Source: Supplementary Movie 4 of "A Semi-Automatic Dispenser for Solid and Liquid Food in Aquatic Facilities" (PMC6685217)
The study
The authors built a hand-held, battery-powered dispenser that delivers dry food, or live food in water, to tanks of zebrafish. Live food passes through a stirred reservoir, a pump and tubing, so they film the food animals under a binocular microscope before and after passage and compare their movement.

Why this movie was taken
It shows live brine shrimp (Artemia salina) nauplii in the control condition, that is, before passing through the dispenser, and how they are tracked. The nauplii are the bright shapes on a dark grey background; there is no fluorescent marker. According to the caption, the motion is shown first, then the same movie with the tracking (from the authors' software, FastTrack) overlaid. The opening is labelled "Real-time motion"; the original recording was at 25 images per second. No clock or scale bar is visible in the frames checked. The file ends with a credits card, which is not data.

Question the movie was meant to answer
How do untreated nauplii move, and can their individual paths be followed by the tracking software?

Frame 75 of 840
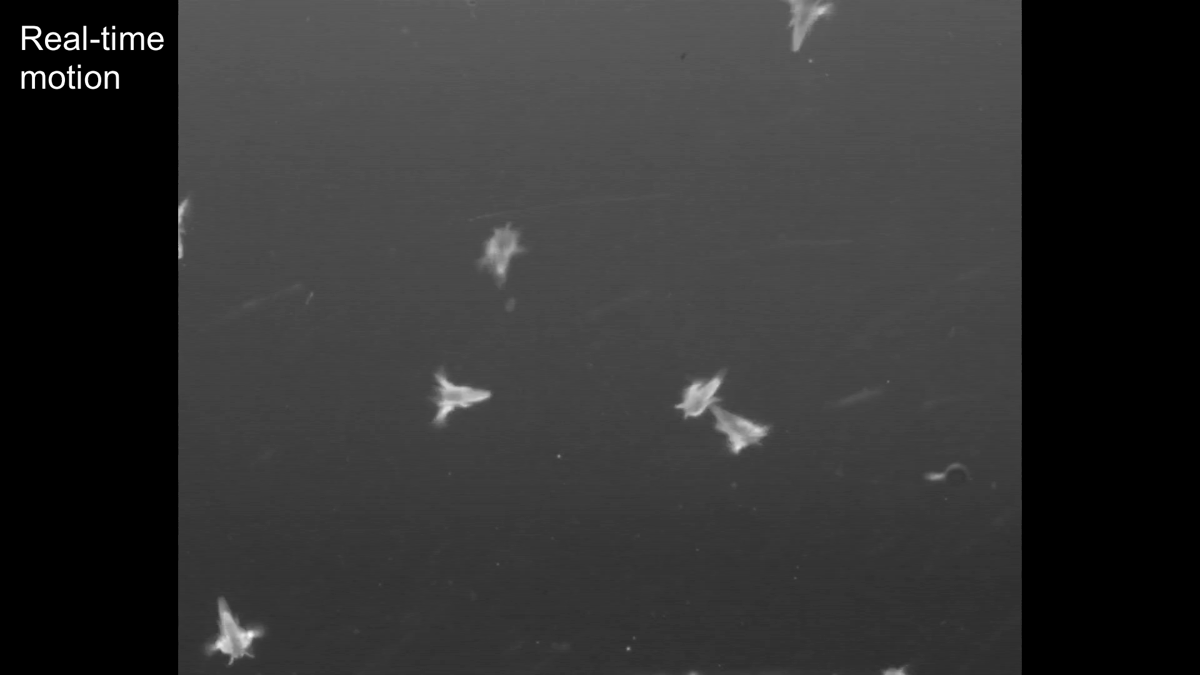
The animals are newly hatched brine shrimp larvae, each a small swimming machine. In Artemia nauplii generally, a pair of large second antennae near the head does the rowing, while the smaller antennules and mandibles lie close by and the limbless trunk trails behind. Muscles sweep the antennae back with their setae spread, then recover them with the setae folded. At this size viscosity damps coasting, so speed within each stroke cycle follows the beat, and remaining yolk fuels the work. The experiment asks how nauplii swim before pumping and whether software can follow each one, giving a baseline against which damage to antennae or muscle in the dispenser would show as slower or altered movement.

Here the nauplii look structurally intact: five lie wholly in view and others are cut by the field edges. Several show a broad front with limbs held out and a tapering trunk, and they point in different directions, with no sign of a common heading. Two touch or overlap in projection, which could challenge identity tracking. The small ringed object off to one side lacks a nauplius outline; it is perhaps a bubble or an empty cyst shell. One still cannot show beating or speed, so vigour remains untested.

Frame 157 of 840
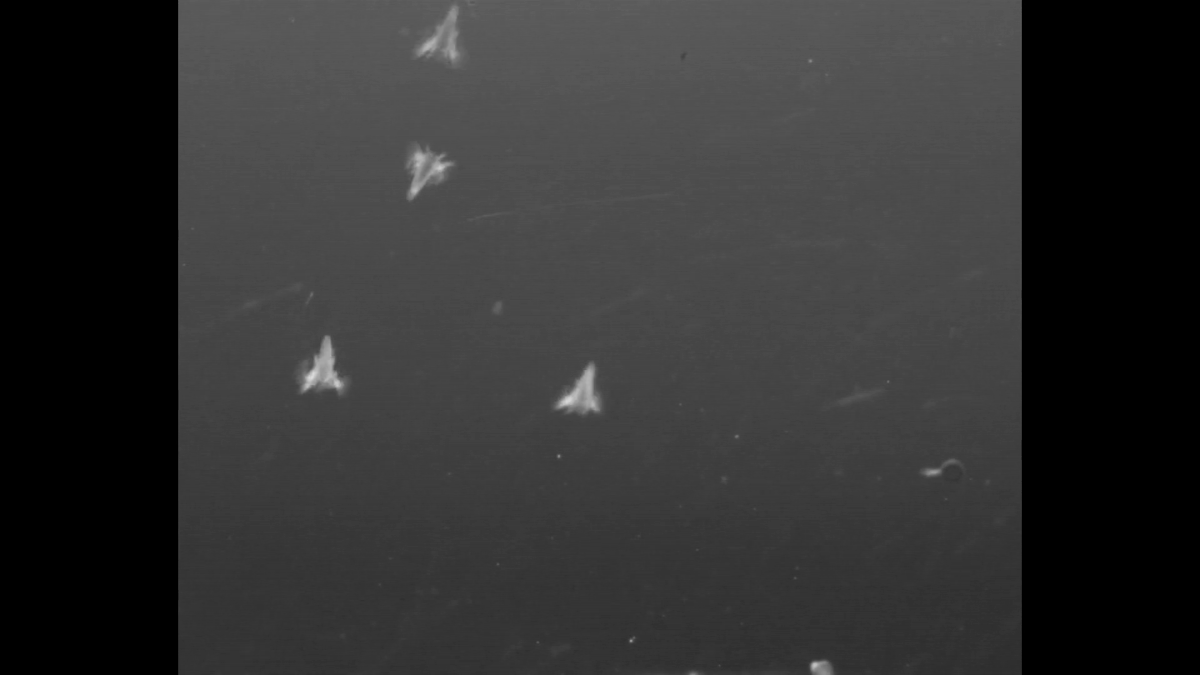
The nauplii are propelling themselves vigorously, each on its own course, at roughly one to five body lengths per second at the original rate. Specks on the substrate stay fixed and the ringed object barely moves, so a shared current cannot explain this; the ringed object's near immobility also fits an inert bubble or shell.

The larva left of the centre shows active steering. It first circles clockwise for about two turns in 2.4 s, then within a fraction of a second reverses and begins turning counter-clockwise. One weak or damaged antenna should bias turning one way, so the larva probably switches which side pushes harder, or rolls over so that the same bias appears mirrored.

The touching pair has parted, and two other animals later came together and separated, so contacts look like brief crossings, not attachment. The outlines alternate between broad with limbs spread and slim, consistent with antennae caught at different stroke phases plus rolling. Antennal beats, about ten per second in other work (PMC12893912), are too fast to count here. Some animals dim and blur, probably by swimming out of focus.

Untreated larvae thus show working limbs and reversible steering.

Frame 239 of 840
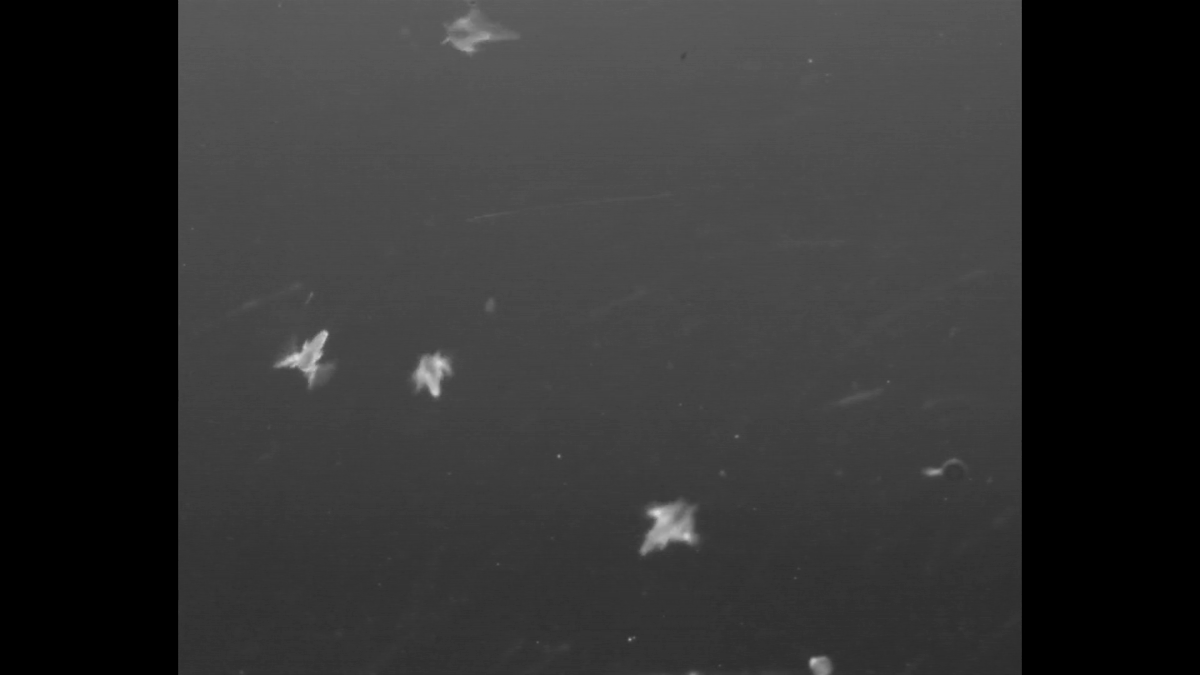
The nauplii are steering as well as rowing, and two neighbours circle in opposite senses at the same time. Over roughly three seconds at the original rate, the leftmost larva swings its trunk counter-clockwise through most of a full turn, while its body traces a loop only a little over a body length across at about one body length per second, with the head broadly leading. This sustained one-sided turning probably reflects unequal thrust from the left and right antennae. Its spread limbs and continued travel argue against paralysis, and it turned the other way moments before, so a turning bout fits better than a fixed natural asymmetry.

Its nearest neighbour moves about twice as fast and curves clockwise through more than a full turn, alternating between spread and slim profiles as its limbs fold or its body rolls. Opposite loops side by side rule out a swirl in the water as the common cause. Two larvae above briefly overlap, then separate, and another swims in from the lower edge.

Untreated nauplii therefore already circle, so circling after pumping would not by itself indicate damage. Net displacement would also understate their activity; path length and turning are needed too.

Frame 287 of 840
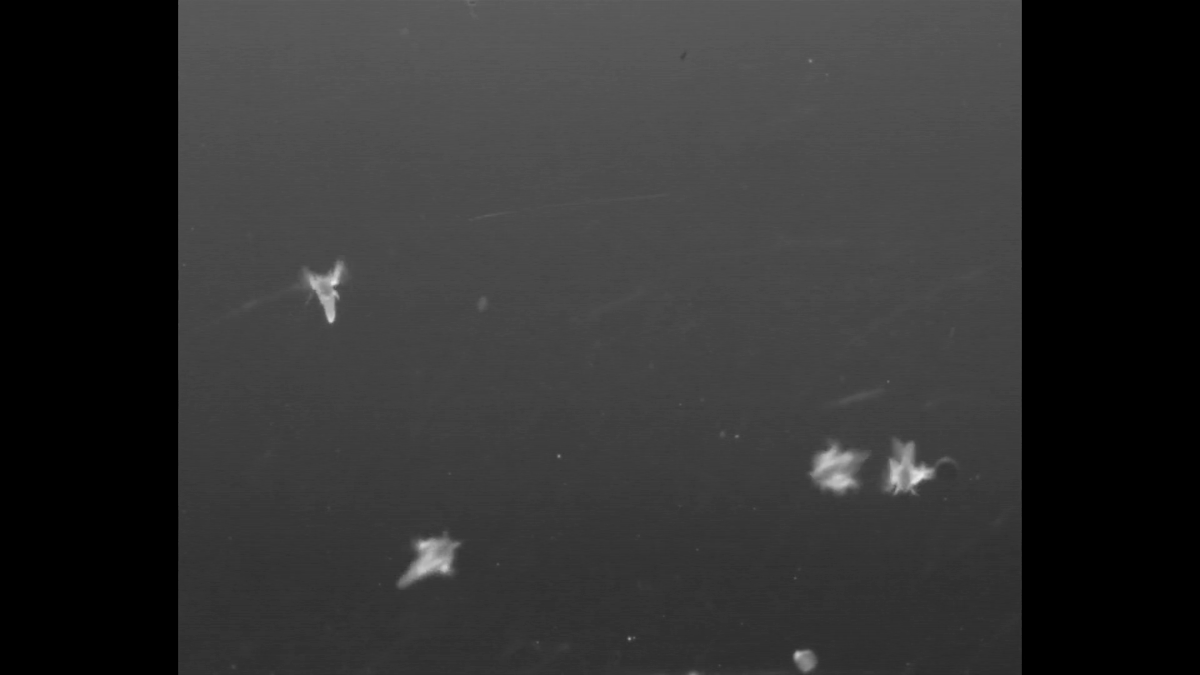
Each larva keeps rowing under its own steering, and close encounters do not stop it. The leftmost nauplius keeps turning, its trunk swinging through more than half a turn in about two seconds while its body shifts only about a body length. This supports a sustained left-right thrust bias. Its neighbour brushes or passes over it, then moves off trunk-last and later swings to a new heading.

A third larva follows a sinuous course at roughly three body lengths per second. Its arcs probably reflect changing balance between the antennae, perhaps with body rolling. A newcomer then enters from the side, swims head-first with its trunk trailing, and comes almost into contact with it. The two remain distinguishable, because the newcomer's trunk keeps swinging smoothly as it passes between its neighbour and the ringed object; with sparser views this would be a realistic chance to swap identities.

The limbless rounded body at the lower edge, perhaps an unhatched cyst, and a faint particle only creep. Background drift is therefore slight, and the larvae's travel is active swimming.

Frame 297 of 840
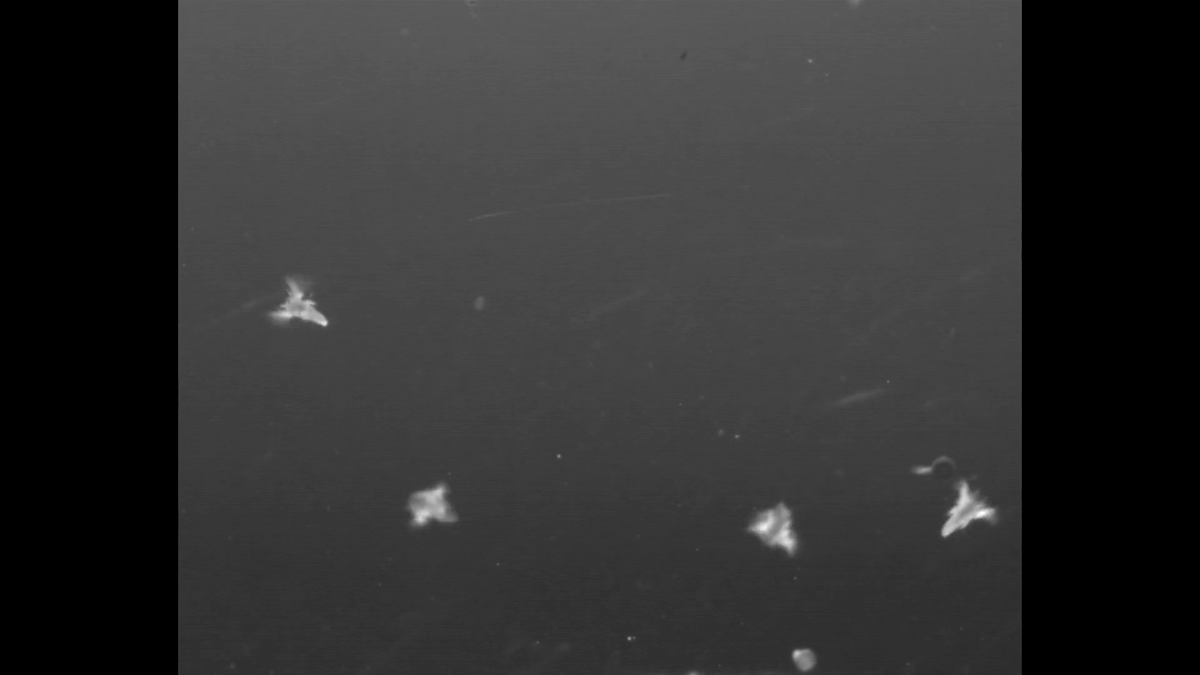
The nauplii are turning sharply without stopping, so steering can be seen within about 0.4 s at the original rate. As the larva beside the ringed object moves away, its trunk swings through more than a quarter turn and its body advances about one length. The larva nearer the lower edge turns almost as far, then looks shorter, probably because it pitches or rolls. The leftmost one pivots its spread-limbed front around a trunk tip that hardly moves, as expected if uneven antennal thrust acts at the head.

All three rotate in the same sense as viewed, but the nearly stationary particles argue against a swirl in the water. Dorsal and ventral sides cannot be told apart, so the stronger antenna cannot be assigned.

The close pair separates by opposite routes, each moving at roughly three body lengths per second. With this denser sampling both stay distinguishable, so following individuals looks feasible, although individual strokes remain unresolved.

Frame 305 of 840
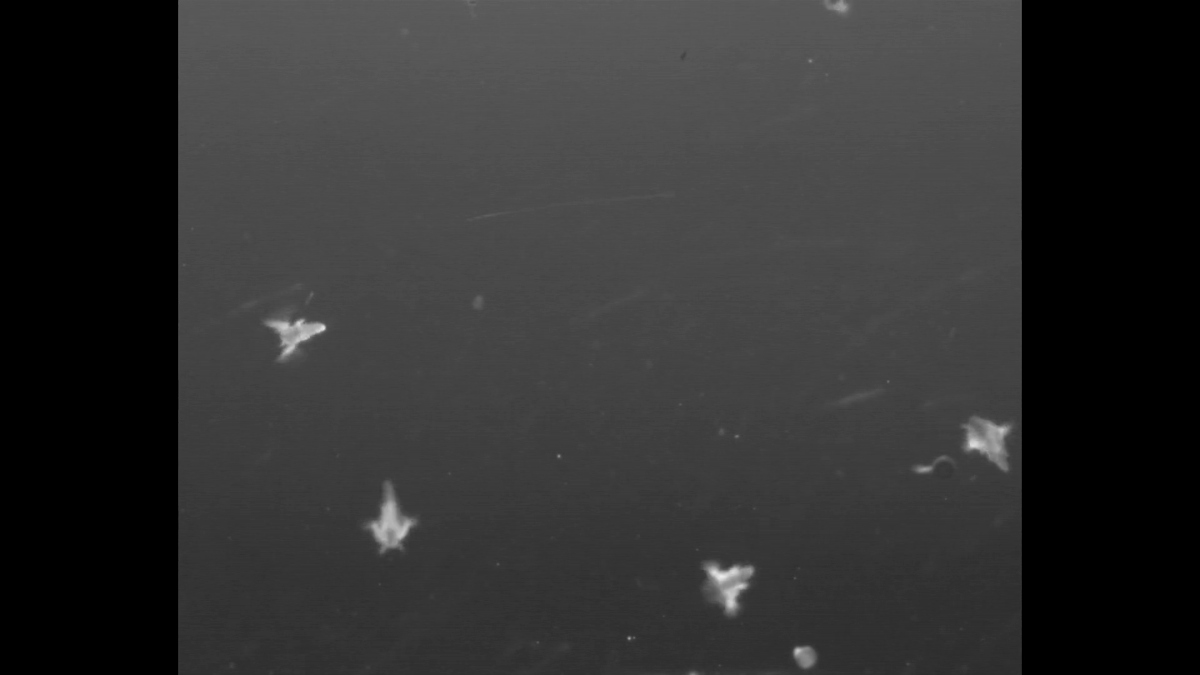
The larvae keep steering with their head-end limbs, and the turning bias persists through another 0.3 s or so. The larva beside the ringed object swings its trunk through about a quarter turn while advancing roughly a body length, so it curves back from the field edge. The leftmost one again sweeps its front around a nearly fixed trunk tip, by about 50°. Both turn in the same sense as before, as does their lower-left neighbour, which suggests sustained unequal antennal thrust rather than isolated jerks.

That neighbour changes from a compact outline to a long, nearly symmetrical one with limbs out on both sides and the trunk trailing. A rigid trunk cannot grow this fast, so the larva probably pitched or rolled.

The ringed object hardly moves despite a larva rowing close by, so the wake reaching it is weak, perhaps because the two lie at different depths. Another animal is entering at the upper edge, so tracking must start new identities mid-recording.

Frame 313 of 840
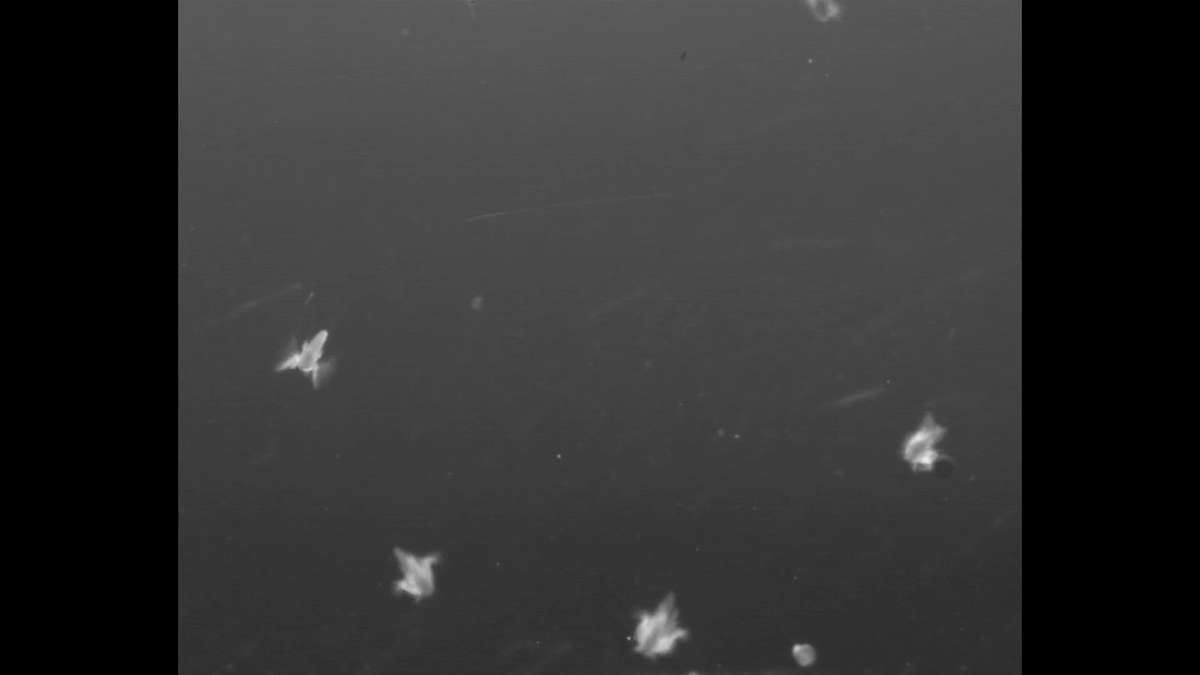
Three of the four fully visible nauplii keep turning in the same sense, while the fourth runs straight, so each larva is setting its own course. The larva beside the ringed object swings its trunk through roughly 120° in about 0.3 s at the original rate while advancing about a body length, probably a tight turn driven by unequal antennal thrust. Its front now overlaps the ringed object, which barely shifts, so the larva probably passes at another depth.

The lower-left larva turns about 35° early, then hardly more as its outline shortens, so its steering is probably uneven, or pitching hides part of the turn. The leftmost still pivots near its trunk tip. The larva near the lower edge instead holds an almost straight, head-first line at over four body lengths per second; its outline changes, but its heading does not, as expected if both antennae push evenly while the limbs beat and the body rolls.

Three larvae turning alike could easily be chance, and the straight runner argues against a swirl. The upper-edge animal advances little, so its entry is not yet certain.

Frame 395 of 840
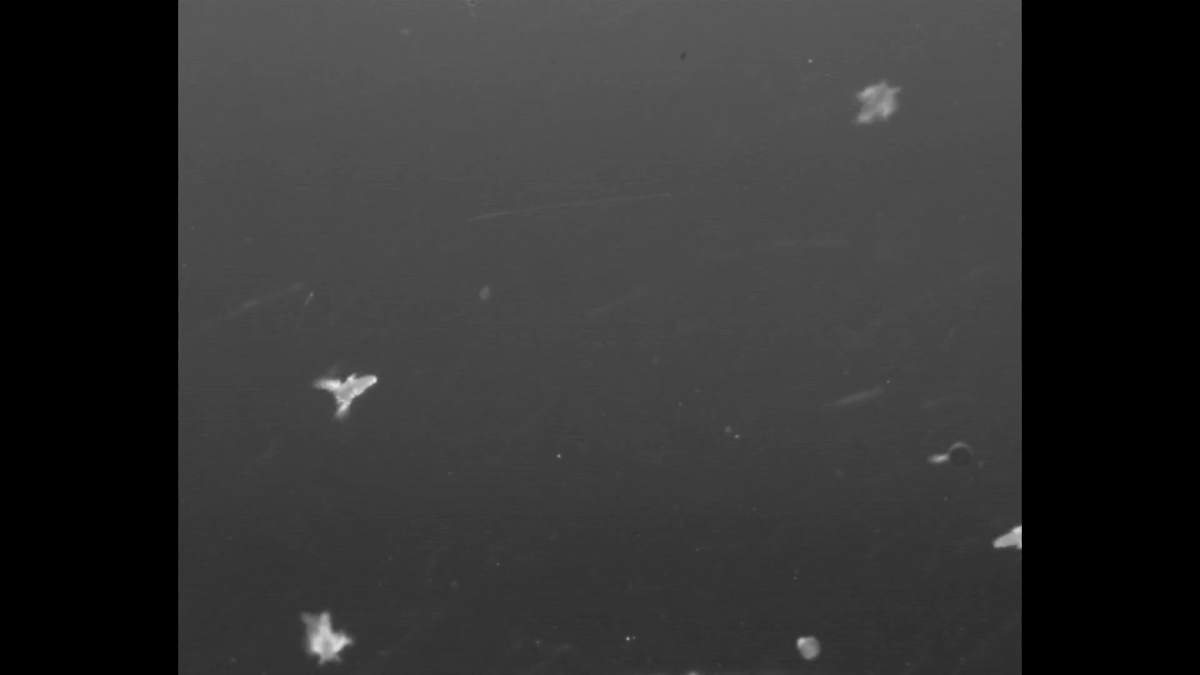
Every larva in view keeps rowing, but they use their thrust very differently. The leftmost nauplius makes nearly two counter-clockwise turns in about 3.3 s at the original rate, yet ends less than a body length from its start. Its turning has quickened: earlier single turns took about 3.5 and then 2.9 s, whereas the two here take about 2.1 and 1.4 s, the last finishing just after this view. Its antennae stay spread on both sides, one folded forward or back at times, so both limbs seem mobile and the loop probably reflects unequal thrust rather than a lost limb.

The lower-left larva also curves counter-clockwise almost without pause, for nearly two turns, but at about 2.5 body lengths per second, so it progresses to the lower edge in a chain of loops. The upper larva now clearly enters, confirming its arrival, and its dimmer outline suggests a different depth. The lower-edge larva leaves view, and visits at the side edge cannot safely be assigned to one animal.

The ringed object has drifted slightly with the cyst-like body and faint particle while substrate specks stay fixed, so it is loose in the water.

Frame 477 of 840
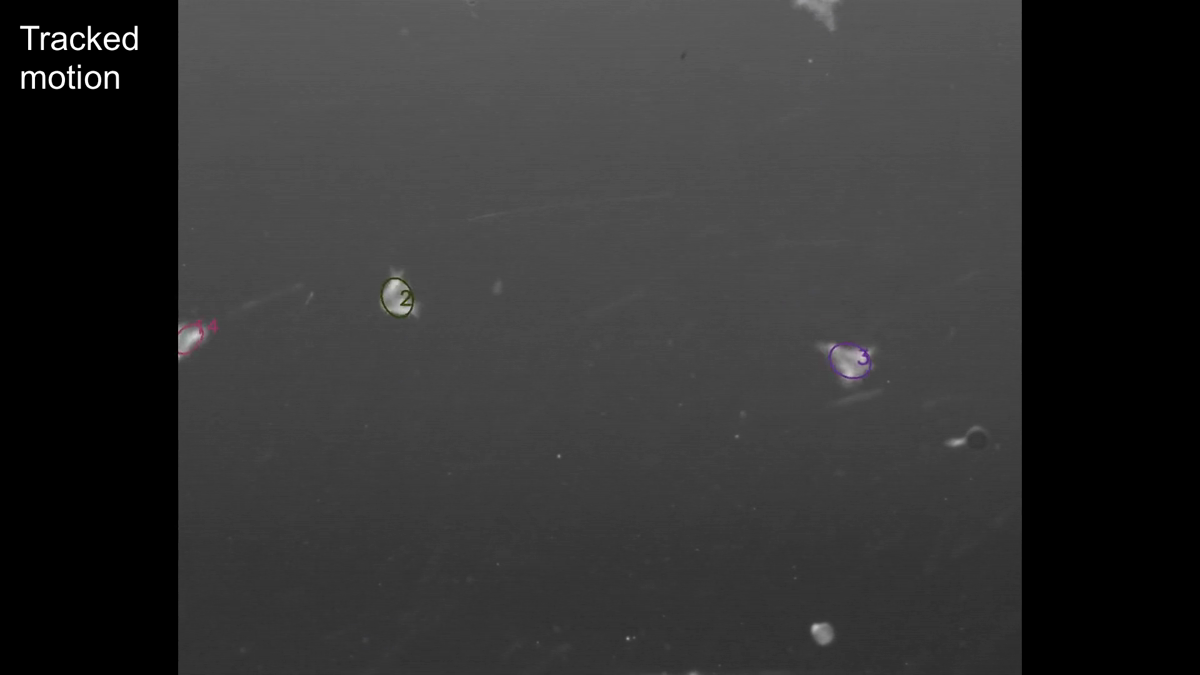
The leftmost nauplius (track 2) breaks off its looping, so its earlier circling looks like a steering bout rather than a fixed limb asymmetry. Its trunk first swings about 230° further in the usual sense within roughly a second, while the body advances head-first by about one length. For the next 1.6 s or so the trunk points almost the same way and the larva creeps at well under one body length per second; then the swing partly reverses and the outline shortens. The left and right antennae probably now push more evenly but with little net thrust, with the body pitched toward or away from the viewer.

Other larvae keep travelling. Track 3 covers about three body lengths per second at times, and the lower one makes about two more counter-clockwise loops before leaving view. The slow particle drift and every larva's position carry on without resetting, so the tracked section continues the recording.

FastTrack keeps track 2's number, but for about 0.3 s its ellipse lies across the spread limbs rather than along the trunk. Position is therefore more trustworthy than heading, and animals at the edges are tracked inconsistently.

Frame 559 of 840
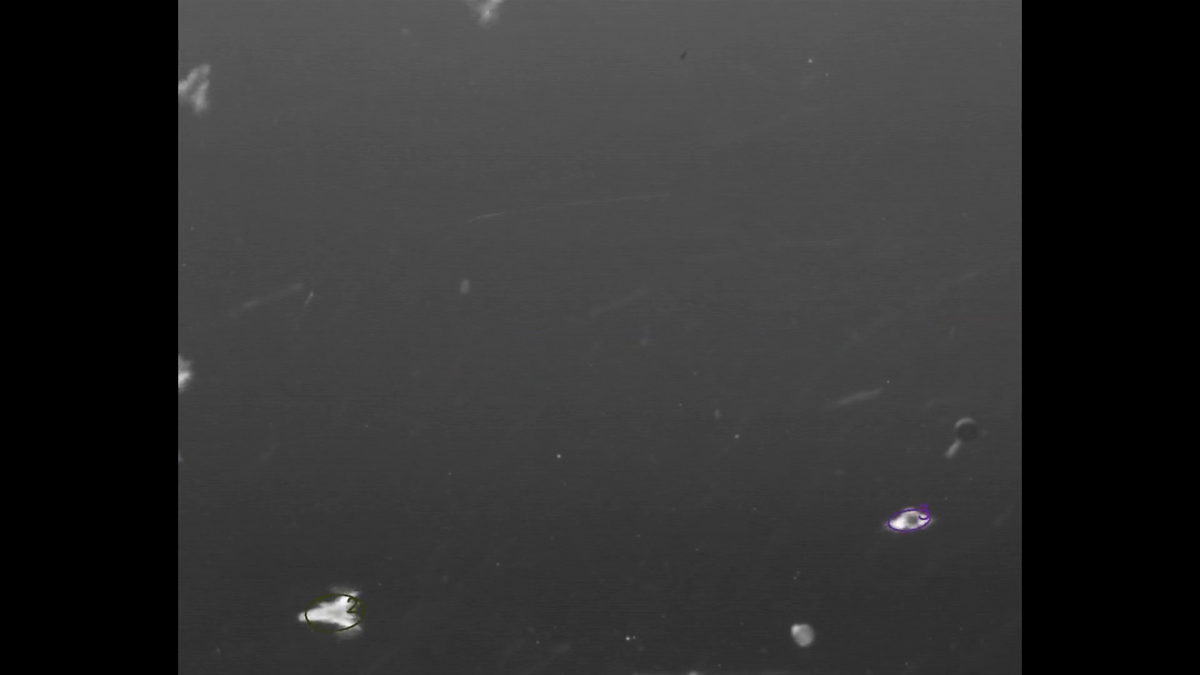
The track 2 larva switches from near-standstill to a travelling run, then turns tightly again, so its steering varies and its antennae still deliver strong thrust. It swims head-first, trunk trailing, at three body lengths per second on average and nearly five at its peak, curving gently clockwise. Then it slows as its curve tightens, and the heading reverses within about half a second while the body moves only about half a length. This turning is opposite in sense to its last loops, so the same larva can turn either way; thrust probably shifts from balanced to one-sided on the other side, unless the body has rolled over.

A dim upper larva is faster still: it sweeps in from the upper edge, rounds one wide counter-clockwise arc at about six body lengths per second and leaves again within 1.5 s. Track 3 alternates between near-standstill and faster moves. As it passes the ringed object, the small bright piece beside that object swings round, pushed by contact or limb-driven flow, which further supports a loose object.

FastTrack holds both identities, but labels the fast upper larva in under half of the sampled views and misses animals at the edges, so its sample favours well-focused, slower swimmers.

